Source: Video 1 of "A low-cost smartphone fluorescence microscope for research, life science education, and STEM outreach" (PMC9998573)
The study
The authors build a cheap fluorescence microscope ("glowscope") from a smartphone, a clip-on macro lens, an LED flashlight and theatre lighting filters, and test what it can record in living zebrafish embryos.

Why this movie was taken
It tests whether the device can follow the two heart chambers separately. It corresponds to Fig. 6: a 3 dpf Tg(myl7:EGFP) embryo, with EGFP (green) in heart muscle cells, filmed on an iPhone 11 Pro under blue light. Two panels: left "Control", right "+ Astemizole", a drug that blocks ERG-type potassium channels (30 µM for 30 min in Fig. 6). Fig. 6 compares one embryo before and after treatment; the video does not say whether both panels show that same animal. At the start, labels mark the ventricle (magenta) and atrium (blue); the on-screen text calls the ventricle the brighter chamber in the treated panel. Playback is in real time; no clock or scale bar is visible in the frames supplied.

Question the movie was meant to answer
Can atrial and ventricular beating be seen separately with this device, and how do their rate and rhythm compare between the two conditions?

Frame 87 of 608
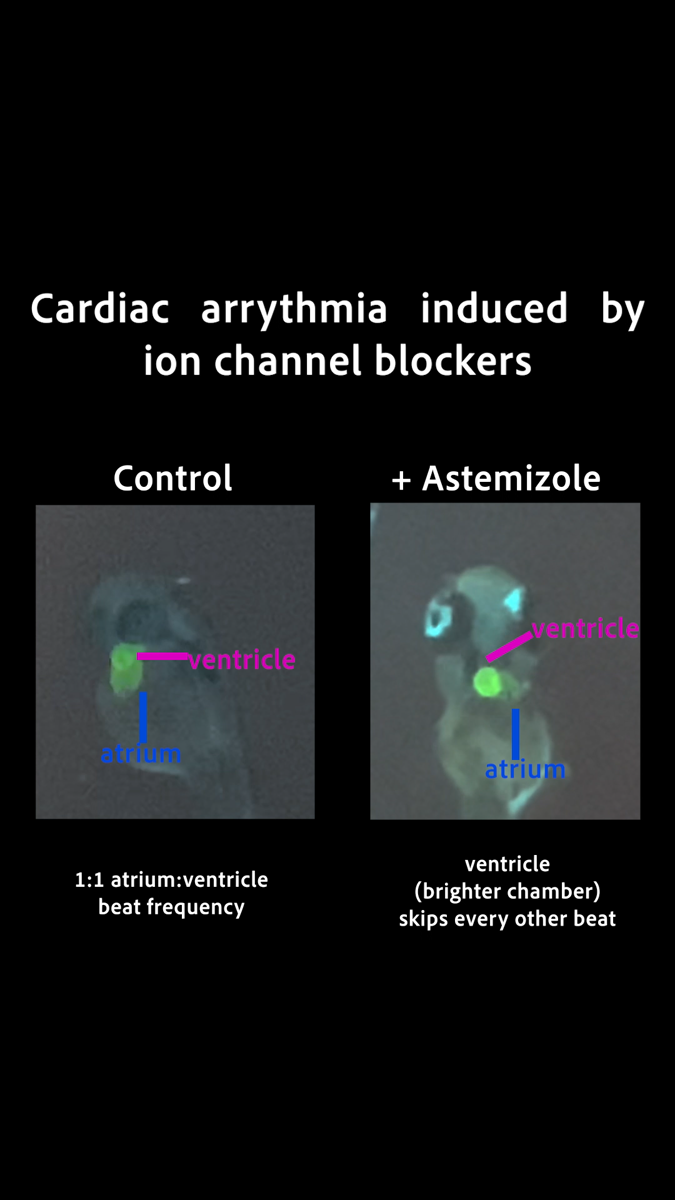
The heart of a 3-day zebrafish embryo is a two-chambered pump, seen here because myl7-driven EGFP fills its muscle cells. In zebrafish generally, pacemaker cells where blood enters the atrium start each beat; excitation spreads through the atrium, slows at the atrioventricular canal, then triggers the ventricle, giving one ventricular beat per atrial beat. Each ventricular cell must repolarise before it can fire again, and ERG potassium channels carry much of that current. Astemizole blocks them, so the ventricle should stay refractory longer and may miss alternate impulses while the atrium keeps pace: 2:1 block, as the caption claims.

In the control, both chambers are distinguishable, a compact ventricle just behind the head and a larger, dimmer atrium tailward of it. In the treated embryo, the ventricle is a compact, bright ball and the atrium a faint patch beside it. The ventricle's thicker muscle probably packs more EGFP into the light path, and contraction could concentrate it further, but the embryos lie at different angles, so chamber size and brightness cannot be compared between panels. EGFP reports muscle position, not voltage or calcium, and one frame cannot establish either chamber's phase, rate or rhythm.

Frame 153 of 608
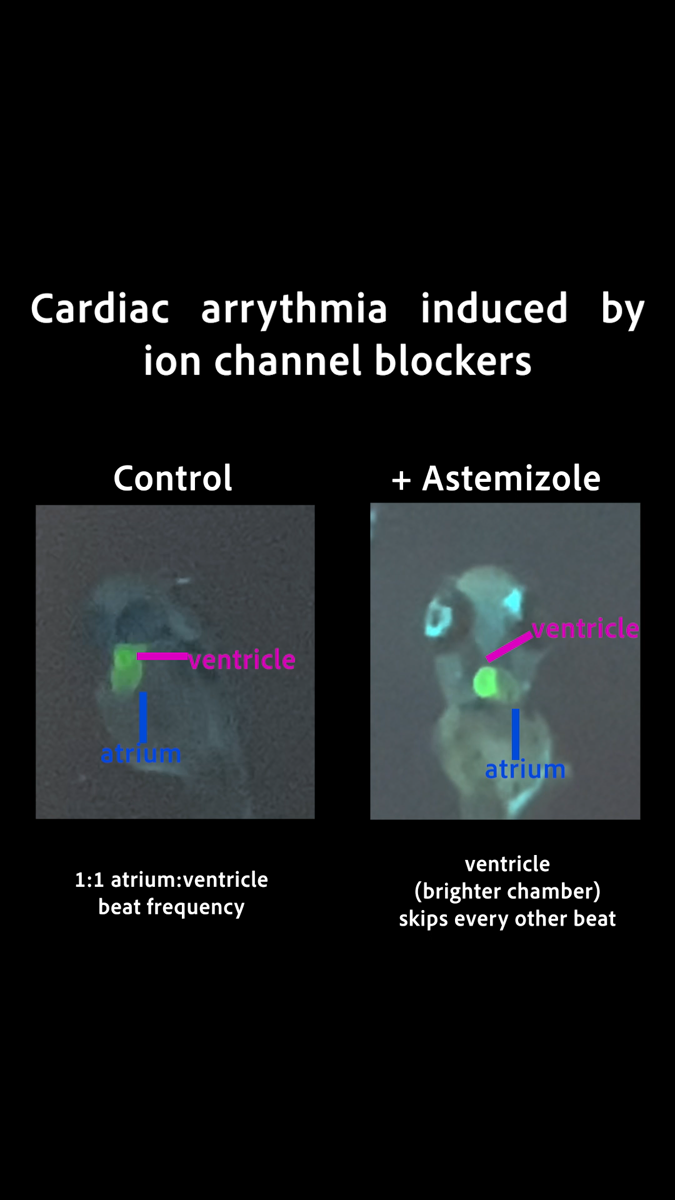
The treated ventricle contracts once for every two atrial strokes in this stretch, the 2:1 pattern the caption claims. It starts loaded and round, then shrinks for about 14 frames as the atrium widens, and is at its smallest when the next atrial stroke arrives. That stroke only partly refills it; no contraction follows, and it waits flat-sided beside a reopened atrium. The following stroke fills it to a large ball and it contracts again, its profile falling by more than a third. Another stroke then meets the small ventricle and again brings only partial filling.

The unanswered impulse therefore finds ventricular muscle barely out of contraction. Delayed repolarisation under ERG block would leave it refractory at that moment; in larvae given another ERG blocker, terfenadine, the ventricle was also still contracted at the missed beat (PMC8533351). EGFP shows the missing contraction, not the failed impulse.

In the control, the atrium narrows three times, about 24 frames apart, and a broad ventricle becomes compact after each, fitting 1:1 coupling.

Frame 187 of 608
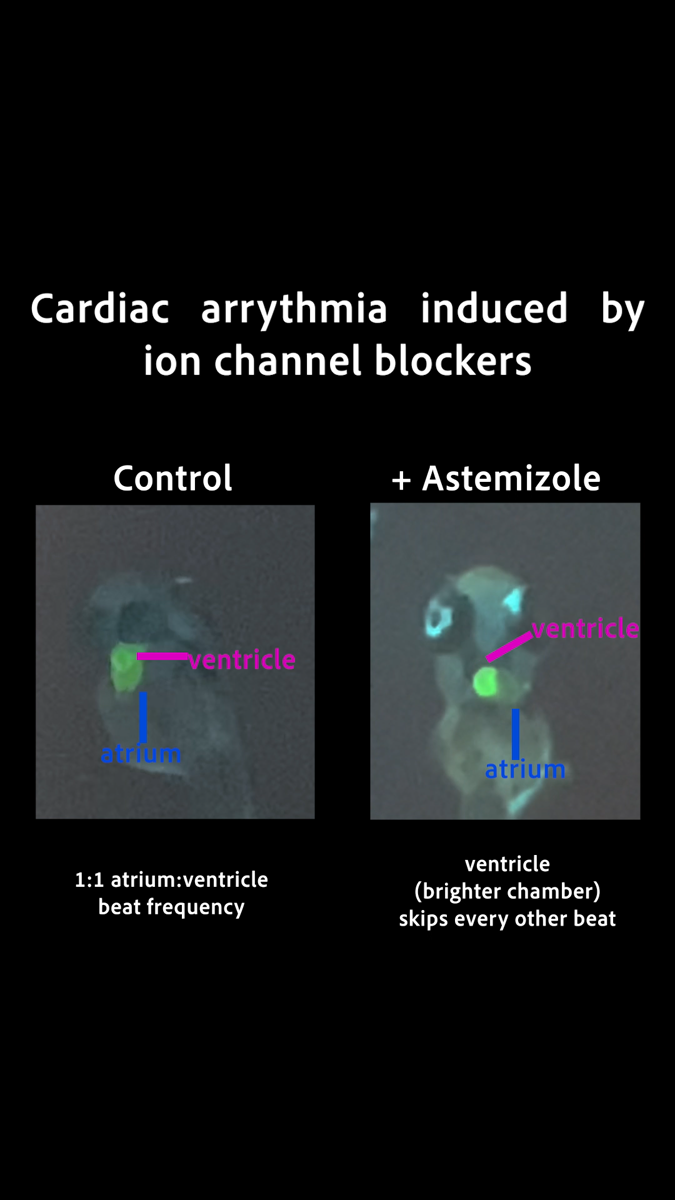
The treated ventricle answers the first of two atrial strokes here and misses the second. The first draws in the atrium and swells the ventricle to a large ball; the ventricle then contracts, its profile falling about 40% over some 16 frames while the atrium widens. The second stroke arrives as the ventricle reaches its smallest size. It partly refills and then keeps that intermediate, flat-sided form to the end of the interval, without contracting.

This repeats the 2:1 pattern and shows that a flat side alone does not mean ejection. The waiting ventricle is flat-sided too, but clearly larger than the emptied one. The atrium keeps its pace through the missed beat, so the fault lies between atrial excitation and ventricular contraction, as expected if ERG block leaves the ventricle refractory. Blood itself is not imaged, so flow from atrium to ventricle to outflow is inferred.

In the control, the atrium narrows once, the ventricle then becomes compact above a refilled atrium, and the next atrial narrowing begins, fitting 1:1 coupling for this beat.

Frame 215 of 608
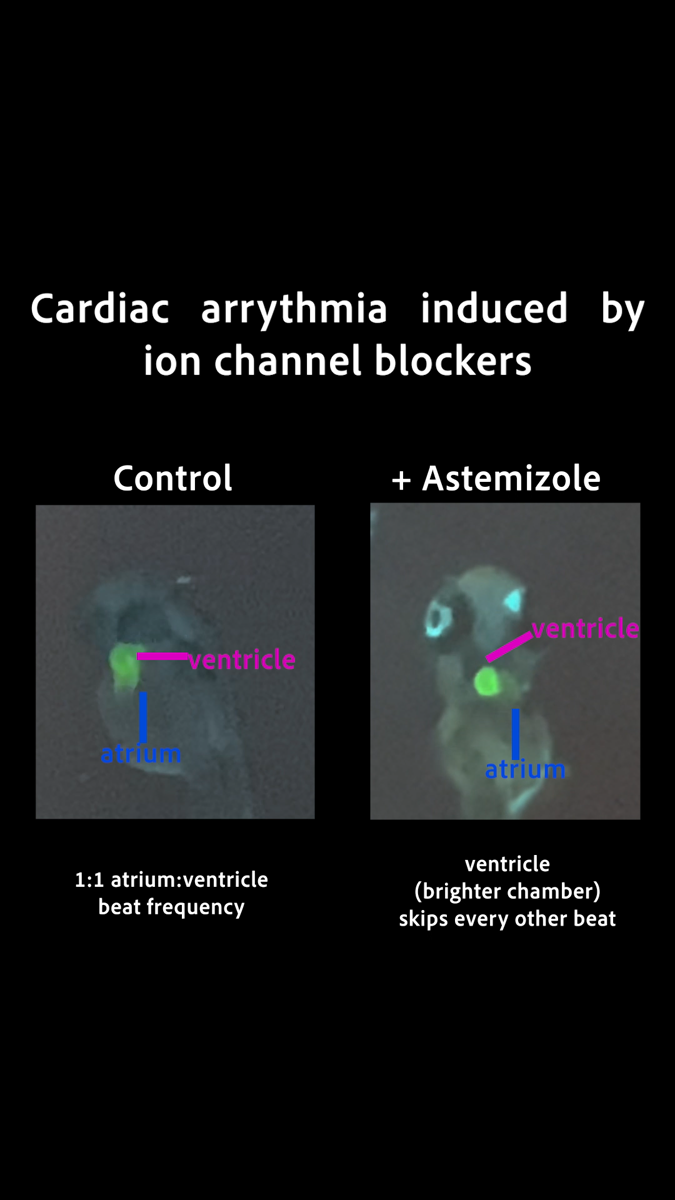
The treated heart makes one answered cycle and begins the next atrial stroke. The atrium shrinks against a ventricle that swells and dims slightly, as expected when filling stretches its EGFP-bearing wall. The ventricle then contracts strongly, its profile roughly halving over about 16 frames while the atrium broadens. At its smallest it is met by the next atrial stroke, marked by a bright strip of muscle at its lower edge toward the atrium, and it partly refills.

Ventricular shortening takes up most of one atrial cycle, so each second impulse arrives about when contraction ends. A prolonged action potential under ERG block would explain both the long contraction and the refusal of that impulse, although EGFP cannot measure the action potential. Whether this latest stroke is answered cannot be seen yet.

The control also shows reciprocal filling: the atrium narrows, the ventricle becomes compact over a broad atrium, and then the atrium narrows again below a fuller ventricle. One ventricular contraction lies between two atrial ones, as in 1:1 coupling.

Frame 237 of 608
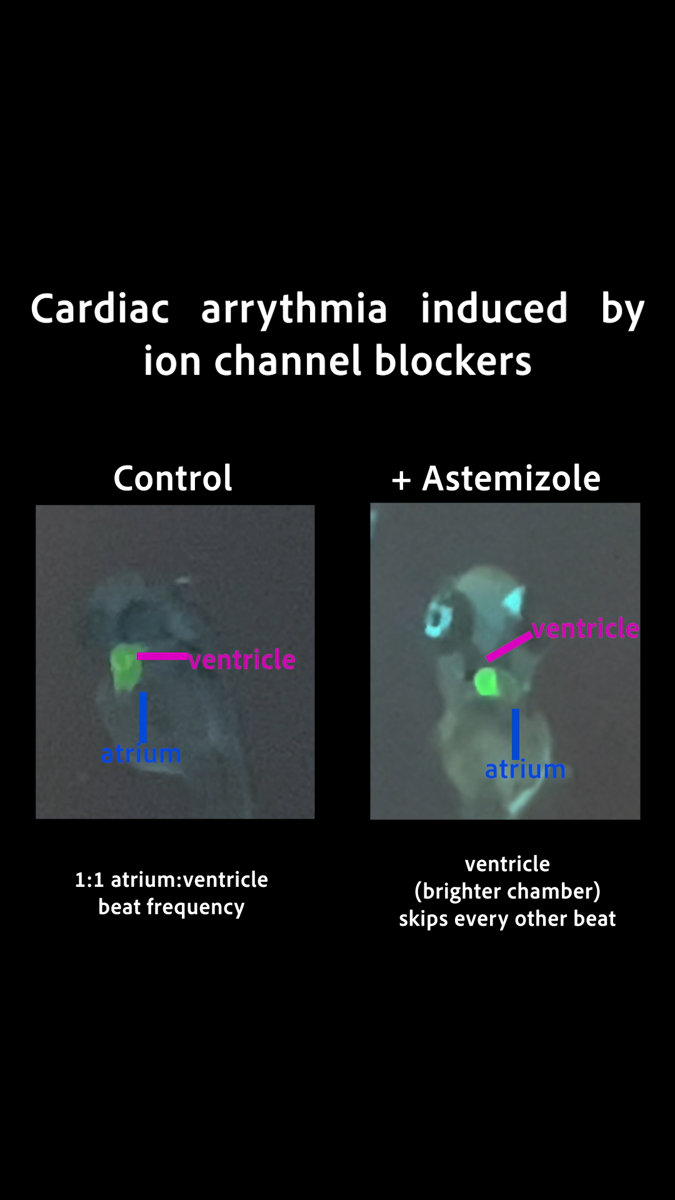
The treated ventricle misses the atrial stroke just before this interval and answers the next. It stays flat-sided at an intermediate size beside a reopened atrium for over half of the interval, without contracting. The atrium then draws in again, the ventricle swells to a loaded ball, and it starts to contract, narrowing as the atrium reopens.

The pause is therefore a skipped ventricular beat, not an ejection held over time: the ventricle was largest after filling by two successive atrial strokes, and only then emptied. Keeping blood from the unanswered stroke should leave more to eject at the next beat. ERG block would produce this if recovery of ventricular excitability takes longer than one atrial cycle, so that alternate impulses find the muscle refractory.

In the control, the atrium goes from narrowed to broad as the ventricle becomes compact, then starts to narrow again, consistent with ejection followed by the next atrial stroke.

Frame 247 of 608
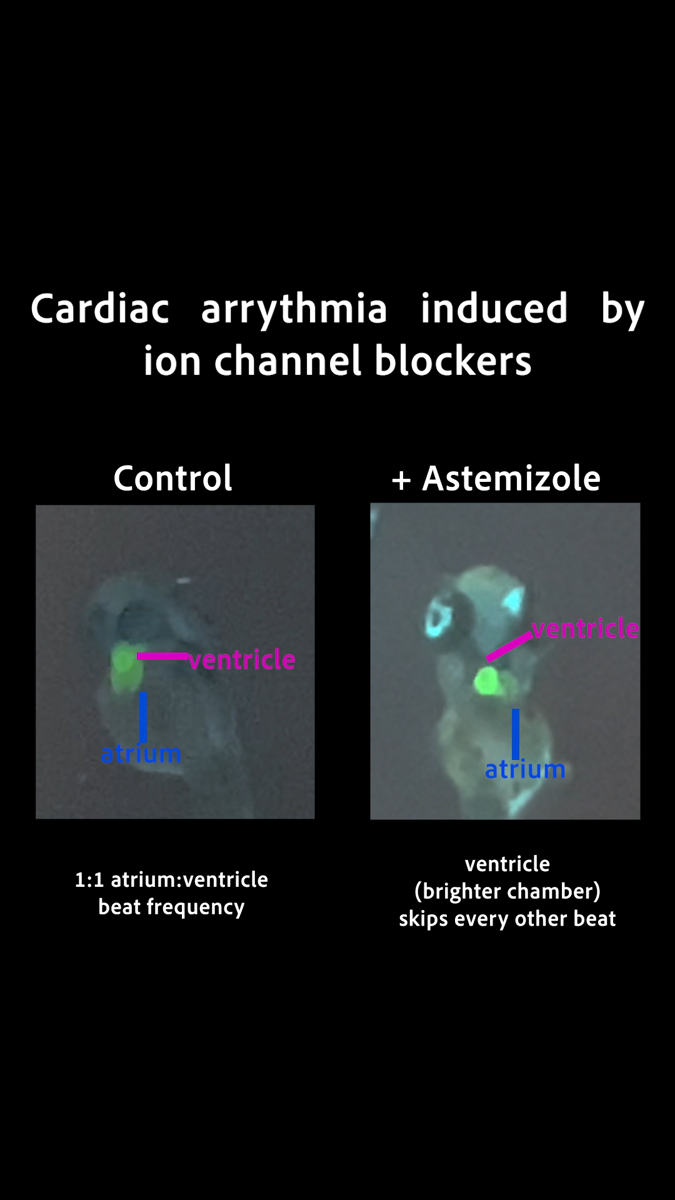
The treated ventricle finishes a contraction and is immediately met by the next atrial stroke. Through most of the interval it keeps shrinking beside a broad, dim atrium and reaches its smallest form. A brighter strip of muscle then appears at its lower edge, between the chambers, as the atrium starts to draw in and the ventricle rapidly re-expands. The strip is probably the atrioventricular canal or adjoining atrial wall, bunching or turning into view; EGFP cannot show whether an impulse is crossing there.

This stroke comes about 16 to 18 frames after the previous one and falls at the end of ventricular contraction, the timing at which earlier impulses in this heart went unanswered. A ventricle still repolarising under ERG block would be expected to fill without responding, but its response lies beyond this interval.

In the control, the atrium narrows against a broad ventricle and then reopens as the ventricle becomes rounder and more compact, consistent with continued alternation of atrial and ventricular contraction.

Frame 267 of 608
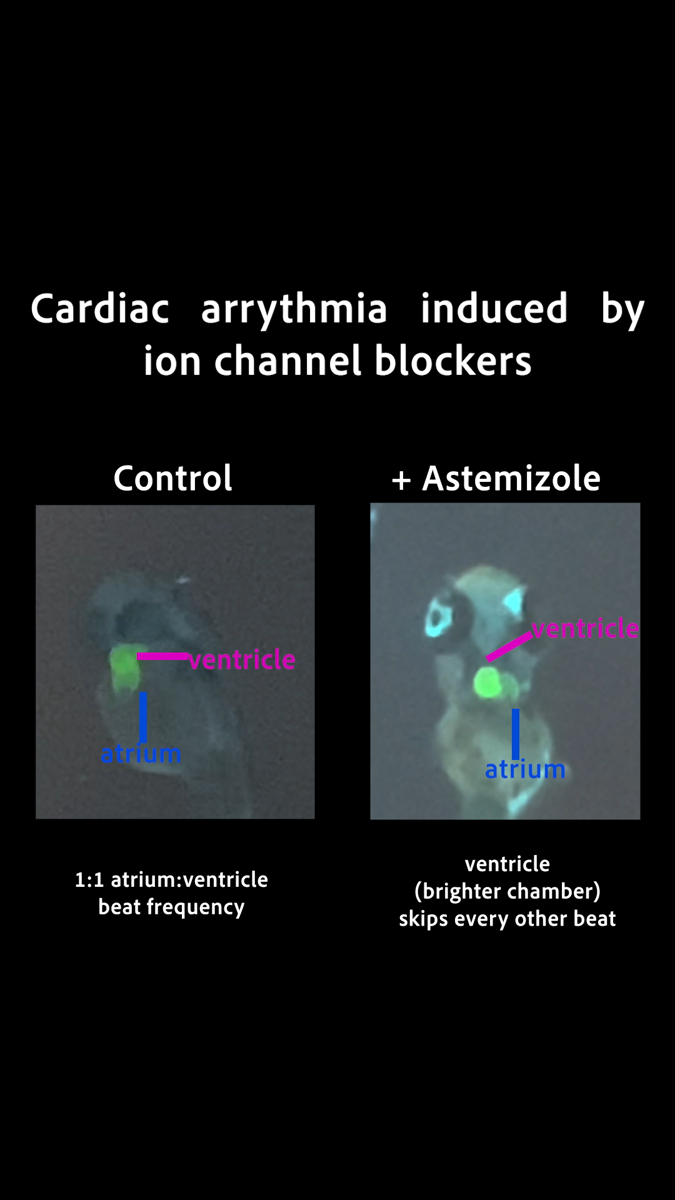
The treated atrium contracts twice here, and the ventricle does not contract between the two strokes. The first stroke ends with a small, dense atrium beside an only partly refilled ventricle. As the atrium reopens, the ventricle holds nearly that size, flat-sided toward the atrium. The second stroke then adds to the load, and the ventricle becomes a distinctly larger, rounder ball.

This is a dropped ventricular beat: an ejection would have shrunk the ventricle by a third or more, as after the answered strokes, but its profile falls only slightly. The flattening is mostly on the face toward the refilling atrium, which probably presses on a relaxed, unfired ventricle. Ventricular muscle left refractory by slow repolarisation under ERG block would behave this way while the pacemaker and atrium continue.

In the control, the ventricle broadens as the atrium narrows and shortens, consistent with another atrial emptying.

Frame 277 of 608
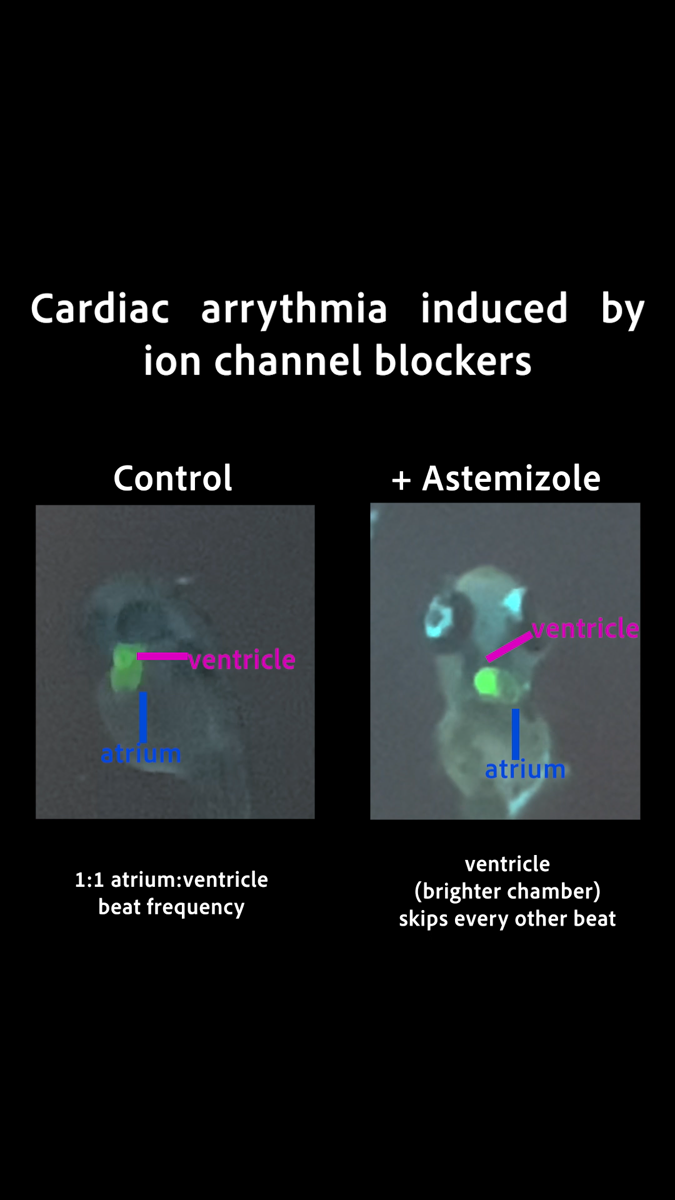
The treated ventricle ejects the load left by two atrial strokes. Starting large and round against a small atrium, it loses about a third of its profile in 10 frames while the atrium broadens and stays wide. The inward movement is greatest at the atrial face, with a smaller retreat of the edge toward the yolk; the opposite wall hardly moves. Shrinkage in two directions, to a size well below the form held after the preceding stroke, points to contraction and not just denting by the filling atrium. Drawing the atrioventricular junction inward could also help pull venous blood into the atrium.

The preceding atrial stroke produced almost no such shrinkage, so successive impulses differ: one is missed and the next answered. This is the alternation expected when ERG block extends ventricular refractoriness beyond one atrial cycle but not beyond two.

In the control, the broad ventricle becomes compact and round as the atrium widens behind it. This probably completes one atrial emptying followed by ventricular ejection, fitting 1:1 coupling for that single beat.

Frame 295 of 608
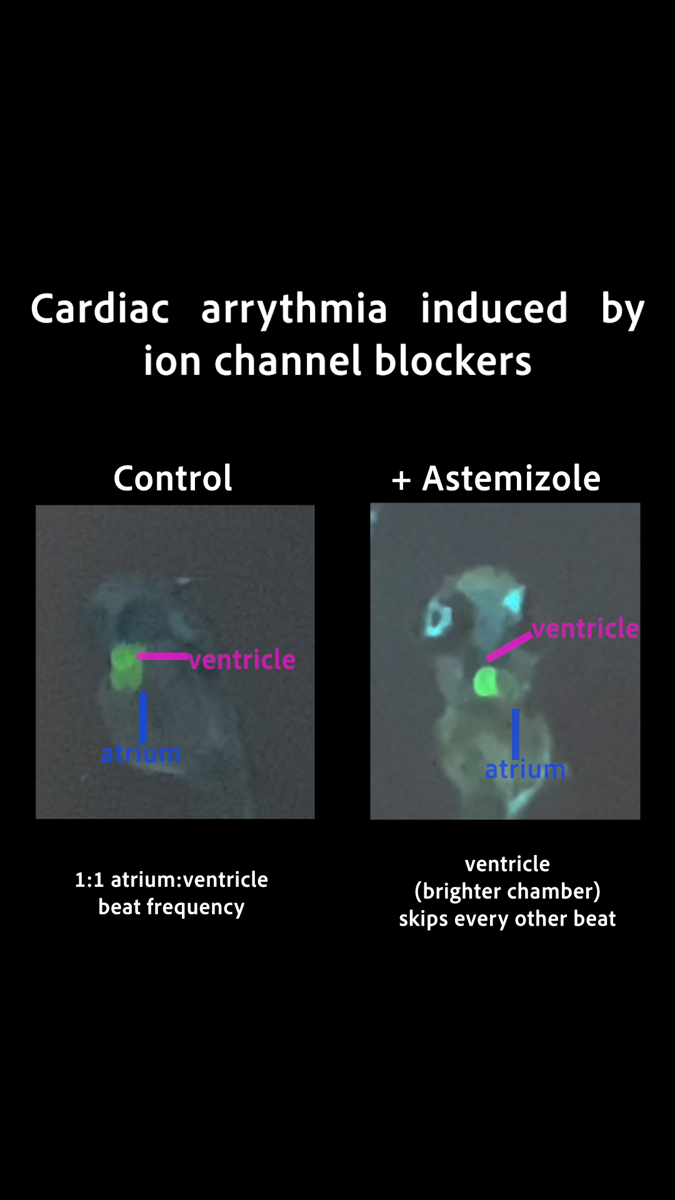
The treated ventricle completes its contraction, and the next atrial stroke fills it without provoking another. The ventricle shrinks to a small, slanted form, a bright strip of muscle appears toward the atrium, and the atrium draws in to a small patch as the ventricle rounds up to an intermediate size. The atrium reopens and stays broad, while the ventricle becomes flat-sided but hardly smaller.

The small form is the end of the previous ejection, so this impulse arrives as ventricular muscle has only just stopped shortening. It is another missed beat: the flat-sided ventricle that follows is waiting, not emptied. The same sequence accompanied the stroke two before this one and not the stroke between, so impulses are missed alternately. That fits ventricular muscle still refractory from delayed repolarisation under ERG block, although a conduction failure in the atrioventricular canal would look the same in EGFP.

In the control, the atrium narrows below a broad ventricle and then reopens, consistent with one more atrial stroke.

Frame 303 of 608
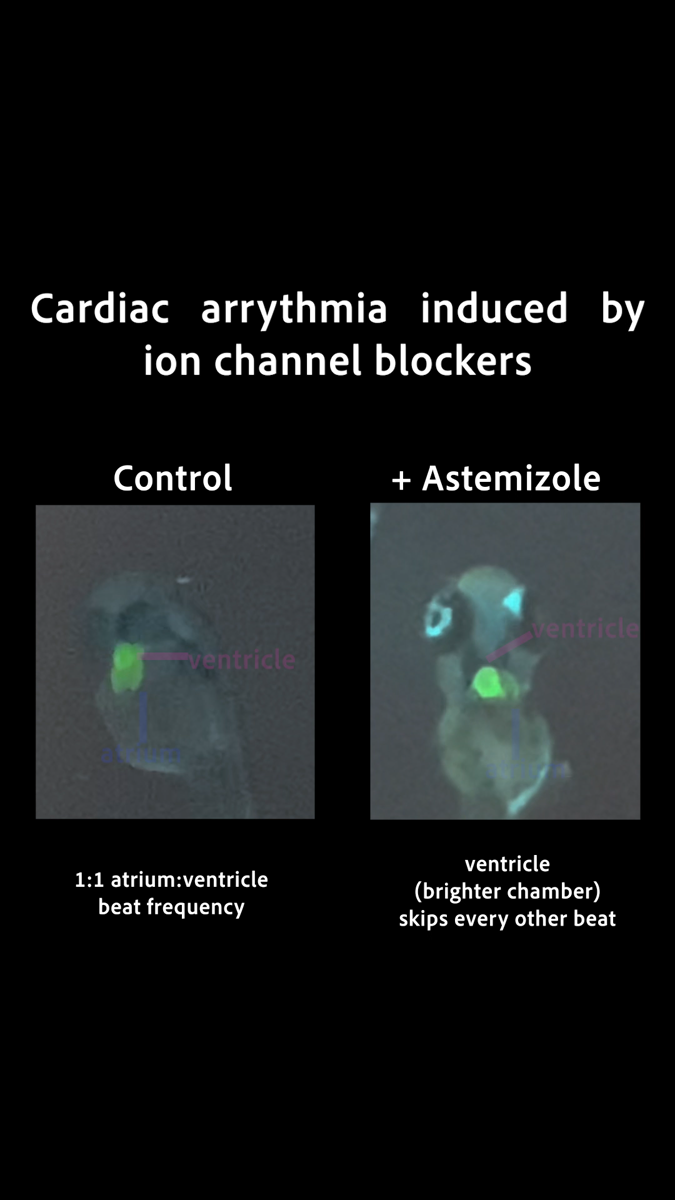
The treated atrium begins another stroke, and this time the ventricle enlarges without first being small. It stays flat-sided against a broad atrium for the first part of the interval, still holding blood from the unanswered stroke. The atrium then draws in quickly to a small patch, and the ventricle widens toward it into a larger, angular dome, as expected if it is relaxed and receiving a second load.

The last four atrial strokes have met the ventricle small, waiting, small and now waiting. The impulses that arrive at the small, just-contracted ventricle are the ones it misses; those that arrive after the wait are the ones it answers. On that pattern this stroke should be followed by a contraction, since the ventricle has had about two atrial cycles to repolarise despite ERG block. The response is not yet visible.

In the control, the ventricle becomes compact above a broad atrium, consistent with ejection after the atrial stroke just before.

